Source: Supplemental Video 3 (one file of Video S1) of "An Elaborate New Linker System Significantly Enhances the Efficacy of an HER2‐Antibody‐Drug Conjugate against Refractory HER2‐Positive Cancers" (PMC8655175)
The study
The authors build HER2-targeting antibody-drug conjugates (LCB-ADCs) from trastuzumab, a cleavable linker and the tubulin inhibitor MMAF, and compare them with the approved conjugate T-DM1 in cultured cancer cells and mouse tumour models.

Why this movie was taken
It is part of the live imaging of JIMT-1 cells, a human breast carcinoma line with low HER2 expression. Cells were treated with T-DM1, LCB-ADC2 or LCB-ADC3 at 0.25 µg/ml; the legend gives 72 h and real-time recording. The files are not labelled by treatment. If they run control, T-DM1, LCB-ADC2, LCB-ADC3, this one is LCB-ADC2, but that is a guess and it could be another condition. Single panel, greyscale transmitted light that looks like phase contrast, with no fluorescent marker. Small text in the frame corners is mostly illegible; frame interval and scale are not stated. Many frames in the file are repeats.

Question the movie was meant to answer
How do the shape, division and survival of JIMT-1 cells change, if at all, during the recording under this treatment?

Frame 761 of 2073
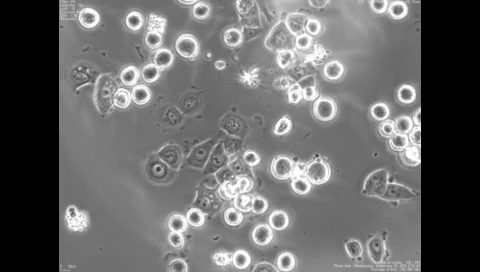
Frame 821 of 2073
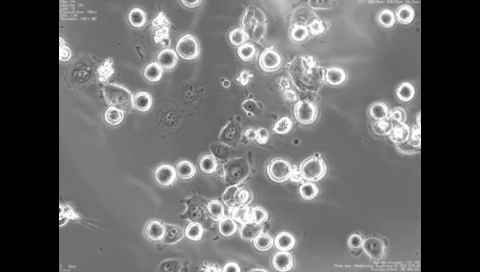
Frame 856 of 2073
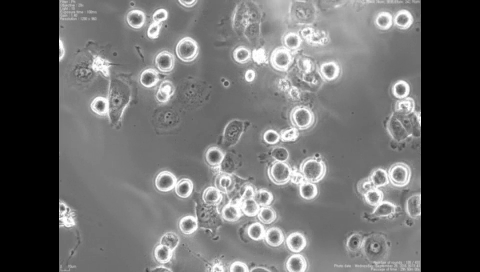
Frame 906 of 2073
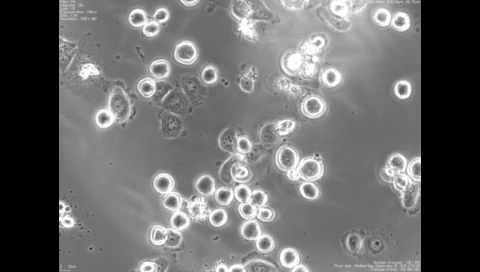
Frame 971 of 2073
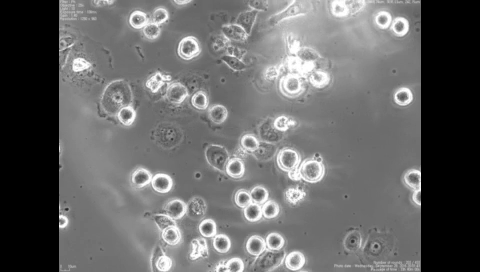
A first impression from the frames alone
A cell round for about 15 h blebs, splits in two, re-fuses and flattens alive. Seen: what looks like the same isolated cell stays smooth and round from about frame 710 to 1124. It is a knobbly mass at 1161, two small joined bodies at 1183, and a bilobed cell at 1243. It holds two compartments divided by a cleft at 1302-1306, is a single outline at 1361, and is broader and flatter at 1420-1479. By the on-screen clock used in the notes, that is roughly 15 h round, then failed cytokinesis and several hours of survival. The two large spheres nearby, also round for more than 13 h, collapsed and did not recover. Inference: neither a long arrest nor violent blebbing predicts death here. The blebbing may be the cortical contraction of a late, disordered mitotic exit, and would leave a tetraploid or multinucleate survivor. Scoring knobbly shape as apoptosis would misclassify this cell.

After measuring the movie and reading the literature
One violently blebbing round cell may have survived
One cell in a drug-treated culture stayed round for at least 15 hours and bubbled violently for about 1.5 hours. It then drew back into a single body whose contents kept changing for about 11 more hours, though no test of life or death was available.

No test of life, caspase activity or chromosomes can be run on these transmitted-light movies, so survival and mitotic exit remain inferences about one cell.

What is seen is the following. After removing repeated frames the movie has about one image per 10 minutes. The target, a smooth isolated round cell near the right edge, tracks back to frame 557, about 20 h before blebbing; the last 15 h are secure. At frame 1133 its outline breaks and for about 1.5 h it is a mass of blebs. These withdraw into two touching lobes that never separate, then a smooth bilobed body for about 4 h, then a single outline. A pale dotted rim appears, like the edges of attached neighbours, and the halo fades. It stays a compact disc, so 'splits in two' and 'flattens' are too strong. It can be judged until about frame 1489, 11 h after blebbing, before other cells cover it.

Is it alive? Dead remnants are also dim discs, and the target's rim brightness and size end in their range. Their inner pattern is frozen, though: correlation after one hour is 0.95-0.99 in 2 remnants, 0.84 in a flat live cell and 0.67 in the target. This favours a living cell, but settling or rotation in a dying one could also lower it, and a first, flawed version of the test did not separate them clearly.

Counts speak against a general rule. Of 5 blebbing cells followed closely, 1 probably survives (the target), 3 end compact, frozen or fragmenting, and 1 is ambiguous. One of the three, cell C, blebbed in the same way and made three lobes, so lobes need not mean a failed division. In Video 2 an apparent recovery was a second cell drifting in. No repeat was confirmed in 3 other movies, two of which were viewed only as whole fields. My detectors were not good enough for a rate.

Figures 3 and 4 and the supplement show arrest, tubulin disruption and death, not single-cell fates, and the passages read do not mention survivors. Slippage and survival under tubulin drugs are established; the nearest paper I opened is PMC9520339. Multinucleated JIMT-1 cells after T-DM1 are known in tumours. What is left is one case: blebbing in transmitted light may not always be death. The wider claim, that neither arrest length nor blebbing predicts fate, is not supported.

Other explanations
1. Apoptosis followed by slow swelling and loss of contrast, about 33%. For: cell C blebs for about 1.5 h in the same way, makes a multilobed body and ends compact and bright without respreading; ghost A goes from knobbly to a dim disc; the target's size and rim brightness end in the ghosts' range. Against: ghost A reaches its frozen state within about 1-1.5 h, whereas the target fades over several hours with changing contents. Settling or rotation could still explain changing contents.
2. Recovery from partial apoptosis (anastasis), about 10%. Same visible sequence; nothing here reports caspase activity, so it cannot be separated from caspase-free blebbing.
3. Mistaken identity, about 2%. In Video 2 a smooth cell that seemed to replace a blebbing mass was another cell drifting in. For the target, no second cell appears between 1105 and 1393.
Sub-question, failed cytokinesis: compatible with slippage but not shown. Cell C made three lobes after blebbing without surviving, so lobes may be withdrawing blebs and not a division furrow.
Repeated frames, drift and focus are not the cause: repeats removed, stage shifts at most 1.5 px per round.

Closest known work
Nearest that I opened: PMC9520339 (in part). Time-lapse of cancer cells in nocodazole, Taxol or vinorelbine: cells die in mitosis or slip and survive, with death through mitochondrial permeabilisation and caspase-3/7. Same: tubulin drugs, long arrest, split fates. Differs: free drugs, other cell lines; no blebbing survivor in the passages returned. Left as new: one apparent survivor that passed through full blebbing, under a treatment in this antibody-conjugate series.
PMC3219209 (opened in part): T-DM1 in JIMT-1 xenografts gives apoptosis, aberrant mitoses and giant multinucleated cells. Same: cell line and drug class. Differs: fixed tumour sections, no single-cell history.
PMC6450912 and PMC6274067 (abstracts only): slippage without cytokinesis and tetraploid fate.
PMC5655817 and PMC6170572 (search openings only): recovery after apoptotic signs including blebbing. Same: reversible apoptotic-looking shape. Differs: mechanism defined with caspase or related markers, absent here.

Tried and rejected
First strips used a wrong column offset because of black side bars (redone). First texture test, on the shifted stack, gave the target 0.91/0.88 against ghosts 0.96 at 1 h because the disc caught the bright halo and cropped edge; redone on raw frames with local following (replaced by 31). 'GhostE' in a check was centred on the gap between cells and is not used. Area and rim brightness do not separate the target from ghosts. The first knobbly-cell detector missed the target, so its zero counts mean nothing; the looser one found the target but also ordinary round cells, 270-518 tracks per movie, so no rate is given. Twelve other knobbly cells or groups viewed in fixed crops: C, G, I, L, M break up or stay small and bright; the rest are unclear, because cells drift or neighbours move in. None is a clear respreader, but this is not an unbiased denominator. Cell A's place is taken by flat cells from 677, but their origin could not be settled.

